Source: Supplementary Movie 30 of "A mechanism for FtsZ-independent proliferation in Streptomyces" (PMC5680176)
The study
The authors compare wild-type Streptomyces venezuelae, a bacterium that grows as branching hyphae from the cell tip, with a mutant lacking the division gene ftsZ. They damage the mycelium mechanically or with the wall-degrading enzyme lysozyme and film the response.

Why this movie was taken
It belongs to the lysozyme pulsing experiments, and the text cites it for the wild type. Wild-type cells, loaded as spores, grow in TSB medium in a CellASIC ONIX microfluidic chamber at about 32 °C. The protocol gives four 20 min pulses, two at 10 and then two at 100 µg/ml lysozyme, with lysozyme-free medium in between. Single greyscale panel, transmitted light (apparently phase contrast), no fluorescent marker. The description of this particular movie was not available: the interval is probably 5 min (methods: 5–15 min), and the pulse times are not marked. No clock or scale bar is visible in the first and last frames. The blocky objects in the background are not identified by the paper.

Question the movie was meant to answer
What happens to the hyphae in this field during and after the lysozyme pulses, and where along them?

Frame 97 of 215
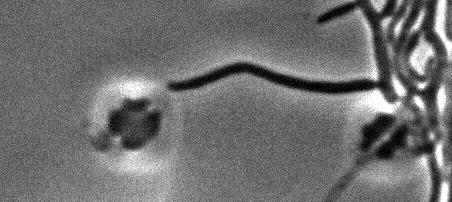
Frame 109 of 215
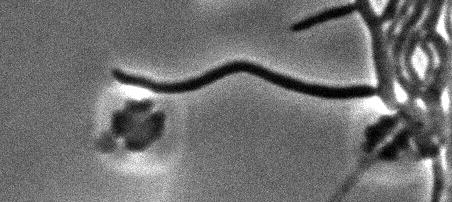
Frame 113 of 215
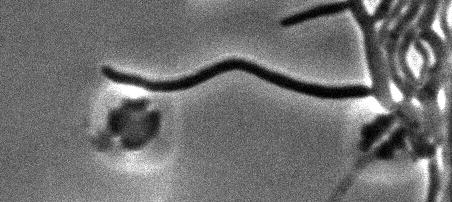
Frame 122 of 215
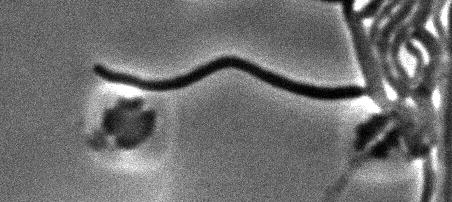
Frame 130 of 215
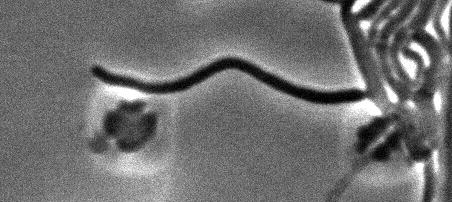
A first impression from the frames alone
Swelling affects the crowded old mycelium and its edge parent, while the exposed daughter branch stays narrow and dark. Seen: from about frame 91 the parent and packed hyphae broaden and grey, the parent reaching about twice its width. The branch attached to that parent, surrounded by medium, keeps its width and darkness along most of its length to the end. Simple enzyme access would predict the opposite, since the exposed hypha should receive at least as much lysozyme. Inference: wall age, local autolysins, nutrient depletion or compartment physiology may set susceptibility more than exposure. Supplementary Movie 14, as cited in earlier notes, shows an exposed hypha also swelling, so crowding alone is not the rule, and age or compartment identity is a better candidate.

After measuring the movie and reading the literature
Parent filament swells and bursts, branch survives
In this movie one parent filament slowly widens to about one and a half times its width, pales and bursts while its side branch survives, but three open, uncrowded filaments measured in two other lysozyme movies also widen, so crowding is not required, and whether wall age matters was not tested.

What could not be tested comes first. Pulse times are not marked, membranes are not stained, and there is no untreated wild-type colony of matched age and density. The cause of the swelling, and any seal at the branch, are therefore inferred. A width-by-wall-age map was possible in one branch only and gave no relation (Spearman -0.64 at frame 118, -0.17 at 211).

Streptomyces grows from its tips, so a parent hypha is older than its branch. The first reader saw a parent and its crowded neighbours swell and grey while an exposed branch stayed narrow and dark, and favoured age or compartment identity.

The contrast is real in the one pair present. The parent widens from 9.7-10.5 to about 15.4 px (x1.5-1.6), starting near frame 108-116, and lyses between frames 205 and 207. The branch survives and widens only about 1.1-fold, but it is not unchanged: its base thickens and its middle and newest end pale. Of two isolated hyphae followed, the other, at lower left, went pale at frames 74-78. The broadening of the packed hyphae is by eye, and phase-contrast shade-off probably adds to their greyness.

Other movies test the rule. All three exposed hyphae measured widened: two in Movie 31 (8 to about 15 px; 9-12 to 17-19 px, the latter from horizontal cuts and already 10-13 px at first) and one in Movie 14 (10-13 to 22-26 px). In a third lysozyme movie, 29, exposed segments lysed without obvious swelling. Crowding is thus not required. Age is less clear. In Movie 14 the younger distal part swelled and the basal part hardly did, but in this movie and Movie 31 parents lysed before their branches. I do not claim an age effect in either direction. Movie 35, with no lysozyme stated, shows no comparable swelling in one hypha, unmatched for age.

The best explanation, about 65%, is ordinary: lysozyme weakens walls, separate compartments swell or lyse on their own schedules, and the branch is closed off from its dying parent.

The source paper already shows this event in Fig. 3c, calls it common, and proposes branch-site sealing and possibly lower susceptibility of branches. Fig. 2h even pictures the swollen exposed hypha of Movie 14; Supplementary Fig. 5 covers the mutant. What remains is a width time course the text does not give. The nearest other paper opened reports hyphae twice as wide in a wall-glycopolymer mutant of the same species. Interest is low.

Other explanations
1. Wall or compartment age, old more susceptible: about 15%. For: in this movie the parent, older than its branch, swells more and lyses; same order in Movie 31. Against: in Movie 14 the swelling is in the distal, younger part of an isolated hypha, basal part nearly unchanged (1 hypha); greying here is strongest in the youngest wall. Not decisive: width in the branch shows no age relation, and its base, the oldest part, thickened and stayed darkest. Age is not excluded.
2. Crowding, local autolysins or depletion as the necessary cause: about 5%. For: the packed mass pales. Against: 3 of 3 measured open hyphae widen in Movies 14 and 31; 1 isolated hypha lyses here. A contribution is not excluded.
3. Optical shade-off and gap loss: likely contributes to the greying of the bundle (about 60%), under 10% as the whole. For: dense hyphae look pale in late Movie 29 and Movie 36. Against: the parent's outer edge faces medium and its width rises steadily.
4. Normal maturation: branches are about half the mature diameter at the branch site (0.32 against 0.65 um), so it may explain the branch base and part of Movie 31's branch (8 -> 15 px, which stayed fairly dark). About 10% for the parent.
5. Flattening or pressure in the chamber: about 5%, untested.

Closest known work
Nearest: PMC5680176 (source, opened): same movie, same parent lysis and branch survival; Fig. 2h pictures a swollen exposed hypha. Left over: the width time course only.
PMC11481543 (CglA, opened by passage): S. venezuelae with reduced wall glycopolymers has hyphae 2.14 against 0.98 um wide and swollen tips; same link of altered wall and wider hyphae, but genetic, no lysozyme challenge in passages seen.
PMC8748795 (SepX, opened by passage): without cross-walls, frequent lysis through the mycelium; lysozyme only as a lysis-buffer reagent there.
PMC7300013 (opened by passage): apical wall less dense than older subapical wall in two S. coelicolor tips, others not conspicuously different; no lysozyme challenge in passages seen.
PMC4990651 and PMC4909990 (cross-membranes): not opened, abstracts only.

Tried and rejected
First parent-width detector locked on to a faint internal ridge after frame 150; replaced, but bins 196-204 remain noisy (gap-centre IQR 9.4-19; two usable frames at 204). A branch trace failed at frame 95. My earlier reading that age acts in the opposite direction rests on grey level in one branch and one Movie 14 hypha; branch width did not support it, so I withdraw it as a general statement. Movie 35 (fragments, no lysozyme stated): one hypha 6-8 px at frame 5, 10-12 px at 30-100, 8-11 px at 120-140; no swelling, though the early rise shows measurement or growth variation of a few px. Movie 36 (12 frames, 15 min, DivIVA strain): dense mycelium pale without obvious widening, by eye. Searches for lysozyme-induced swelling or age-dependent lysozyme sensitivity in Streptomyces found no direct precedent in titles and abstracts of open papers.

